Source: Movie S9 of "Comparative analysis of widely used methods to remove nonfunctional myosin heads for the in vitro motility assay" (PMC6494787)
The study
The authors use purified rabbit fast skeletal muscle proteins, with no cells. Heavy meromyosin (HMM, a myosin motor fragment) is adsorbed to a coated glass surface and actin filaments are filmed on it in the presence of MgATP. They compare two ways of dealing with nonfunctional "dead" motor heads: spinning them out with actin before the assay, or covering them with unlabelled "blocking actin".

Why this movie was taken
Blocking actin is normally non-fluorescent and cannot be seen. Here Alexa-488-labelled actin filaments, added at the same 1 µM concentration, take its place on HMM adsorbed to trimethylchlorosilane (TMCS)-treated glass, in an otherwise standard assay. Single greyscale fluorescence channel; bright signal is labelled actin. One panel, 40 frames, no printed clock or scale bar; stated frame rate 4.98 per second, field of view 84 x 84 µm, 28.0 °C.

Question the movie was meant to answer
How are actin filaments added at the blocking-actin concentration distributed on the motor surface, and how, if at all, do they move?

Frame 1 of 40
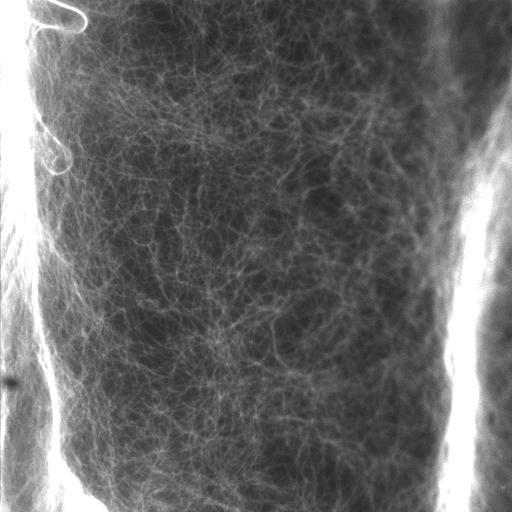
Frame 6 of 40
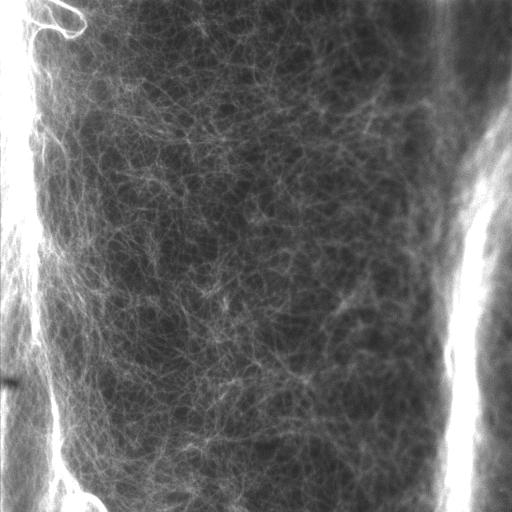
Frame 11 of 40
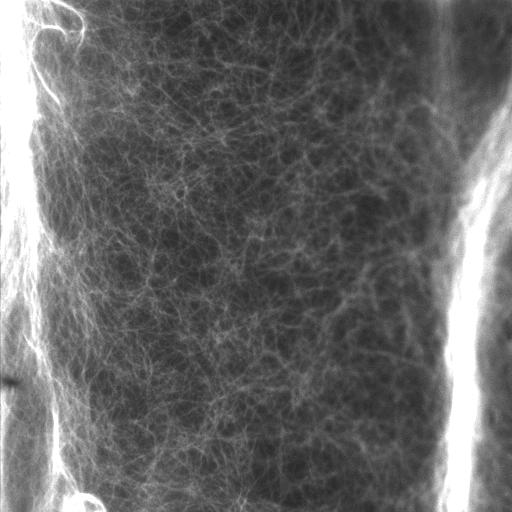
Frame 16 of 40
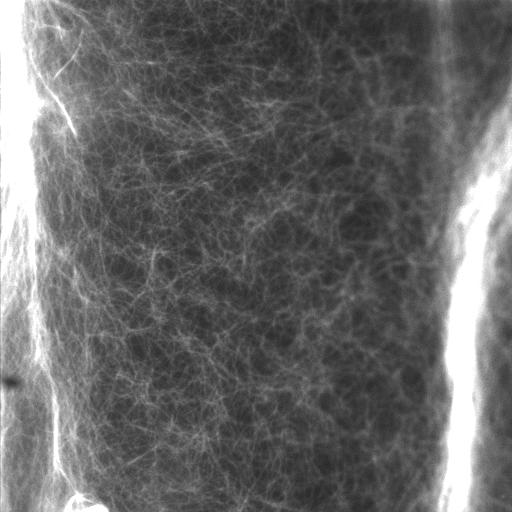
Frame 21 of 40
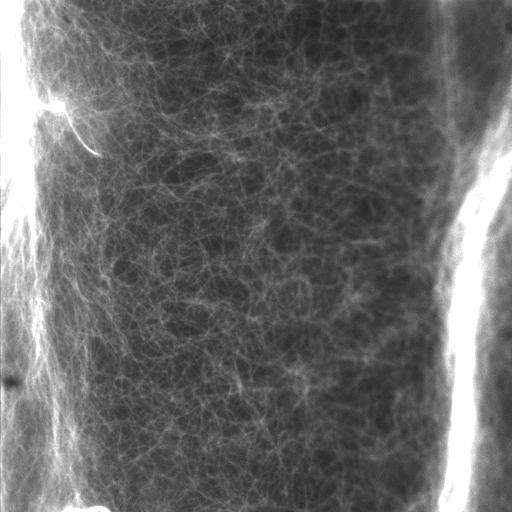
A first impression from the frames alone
Actin at the blocking concentration forms micrometre-thick bundles without any stated crosslinker. Seen: from the first frame, much of the labelled actin lies in saturated, roughly parallel bundles beside a mesh of fine filaments. Established: pure actin at 1 µM does not normally make bundles this thick unless something crosslinks it, crowds it or shears it together. Inference: two-headed HMM that has come off the surface, or ATP-insensitive heads, could crosslink filaments; a crowding agent in the assay buffer or flow during loading could also bundle them. The background names none of these. If unlabelled blocking actin does the same, dead heads between and under bundles would be blocked very unevenly.

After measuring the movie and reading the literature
Thick actin bundles, probably from methylcellulose in buffer
In the one field shown, dense actin on a motor-coated surface gathers into two thick aligned bands beside a fine mesh; the assay buffer contains 0.64% methylcellulose, an additive known to bundle actin without any crosslinker, so the bands are probably ordinary, although no methylcellulose-free control was filmed.

First, what could not be tested. One movie shows actin labelled at the blocking concentration, and it is one field. There is no methylcellulose-free or HMM-free control and no stated flow direction. Fig. S4, described as one control experiment, could not be opened. The cause is therefore inferred.

The bands themselves are real. Two bright bands flank a fine mesh from frame 1 to frame 40. The right is clipped over about 3.7 µm and roughly 6 µm wide at a lower level; the left reaches about 6 µm but thins. Clipping and defocus on the right inflate these widths. Filament texture is aligned near the vertical axis in 16 of 16 band strips (coherence 0.30-0.65), against 0.02-0.21 in 32 mesh strips.

Persistence is weaker than I first thought. Half of the left band's clipped area and 80% of the right's are still clipped at the end. But the apparent survival of left-band texture came from a fixed speck: without it, correlation after 7.8 s is -0.20, and the left edge equals mesh at 0.04. Right-flank values are within the mesh-patch spread at 6 s. The bands hold their place; their filaments may well be moving. Two bundles left the left band and slid at about 5 µm/s, below the roughly 6.5-11 µm/s plotted for single filaments. Two events do not establish slowing.

The stated puzzle mostly dissolves in the Methods: the buffer contains 0.64% methylcellulose, and above 0.2% it is published to bundle F-actin without crosslinker. The first reader named a crowding agent as a candidate and was right that the background omitted it. I put methylcellulose at about 0.6 as main cause. Against it, the published actin was 9.5 µM and without motors, and the mesh in the same buffer is largely unbundled.

Motor-driven swarming is the main rival. The authors note it, citing Fig. S4b; dense actin on HMM forms clusters; and the turnover at the left edge suits it. Shear or an edge could set the common axis. Crosslinking by HMM is possible but nothing seen requires it.

The other four movies opened contain sparse labelled filaments, with no object clipped wider than 2.1 µm. They cannot test repetition.

The passages I read in the paper do not describe bundles or tie them to methylcellulose. Uneven blocking of dead heads is a fair worry, but only uneven actin was seen, in one field.

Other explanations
1. Motor-driven swarming and alignment, the authors' own remark. For: dense moving filaments; HMM-driven clusters form above about 5 filaments/µm²; left-edge texture turns over like mesh. Against: the right band is defocused and its outline 80% kept over 7.8 s. About 0.2 as main cause.
2. Shear, wall or loading aggregate. For: both bands share one axis in 16 of 16 strips; one field. Against: flow direction unknown, untested. About 0.15 as sole cause.
3. Detached HMM or dead heads crosslinking. For: about 58-82% of filaments moved on TMCS without blocking actin, read from Fig. 3a, so nonmotile filaments, and by the paper's reading dead heads, occur. Against: nothing in the pixels requires it; the blocking step is followed by a 1 mM MgATP wash. About 0.05.
4. Pure display artefact. Clipping and defocus inflate width, but alignment in unclipped texture excludes this as the whole account.

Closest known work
Nearest: PMC2443286 (opened at passages). Same: methylcellulose at 0.2% and above bundles F-actin with no crosslinker. Differs: no HMM surface, 9.5 µM actin polymerised with methylcellulose. Left as new: only that such bands may lie beside a sliding mesh in a blocking-actin assay, in one field.
PMC5489493 (opened at passages): dense Alexa-488-phalloidin actin on HMM forms clusters above about 5 filaments/µm². Differs: nitrocellulose, 10-15 min; search for methylcellulose gave no passage.
PMC3413815 (opened at passages): review; without crosslinkers filaments may swarm (Butt 2010, Schaller 2010, Vikhorev 2008b cited), fascin bundles slide on HMM at velocity similar to single filaments.
PMC7749307 (opened at passages): theory of coexisting nematic bands and polar waves.
PMC11445438 (opened at passages): later assay paper; no bundling passage found.
Butt 2010 itself was not found, known only by citation.

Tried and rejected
- Left-band persistence (0.43) rejected: a fixed dark speck made it; -0.20 without it.
- Right-band correlation 0.73 not used: clipped fixed edges. Right-flank 0.15-0.24 not clearly above mesh patches.
- Coherence in checks rejected: zero padding of crops; redone on whole frames.
- Phase-correlation flow returned zero everywhere, even in the changing mesh, so it failed its own check.
- Flank kymographs: no clear slanted tracks.
- Tip tracker swapped objects (steps of 33-50 µm/s); only continuous runs kept.
- Brightness per length in sparse movies spans about 3- to 6-fold, but many objects clip and there is no single-filament reference.
- First brightness script returned nothing.
- Fig. S4 image not viewable.

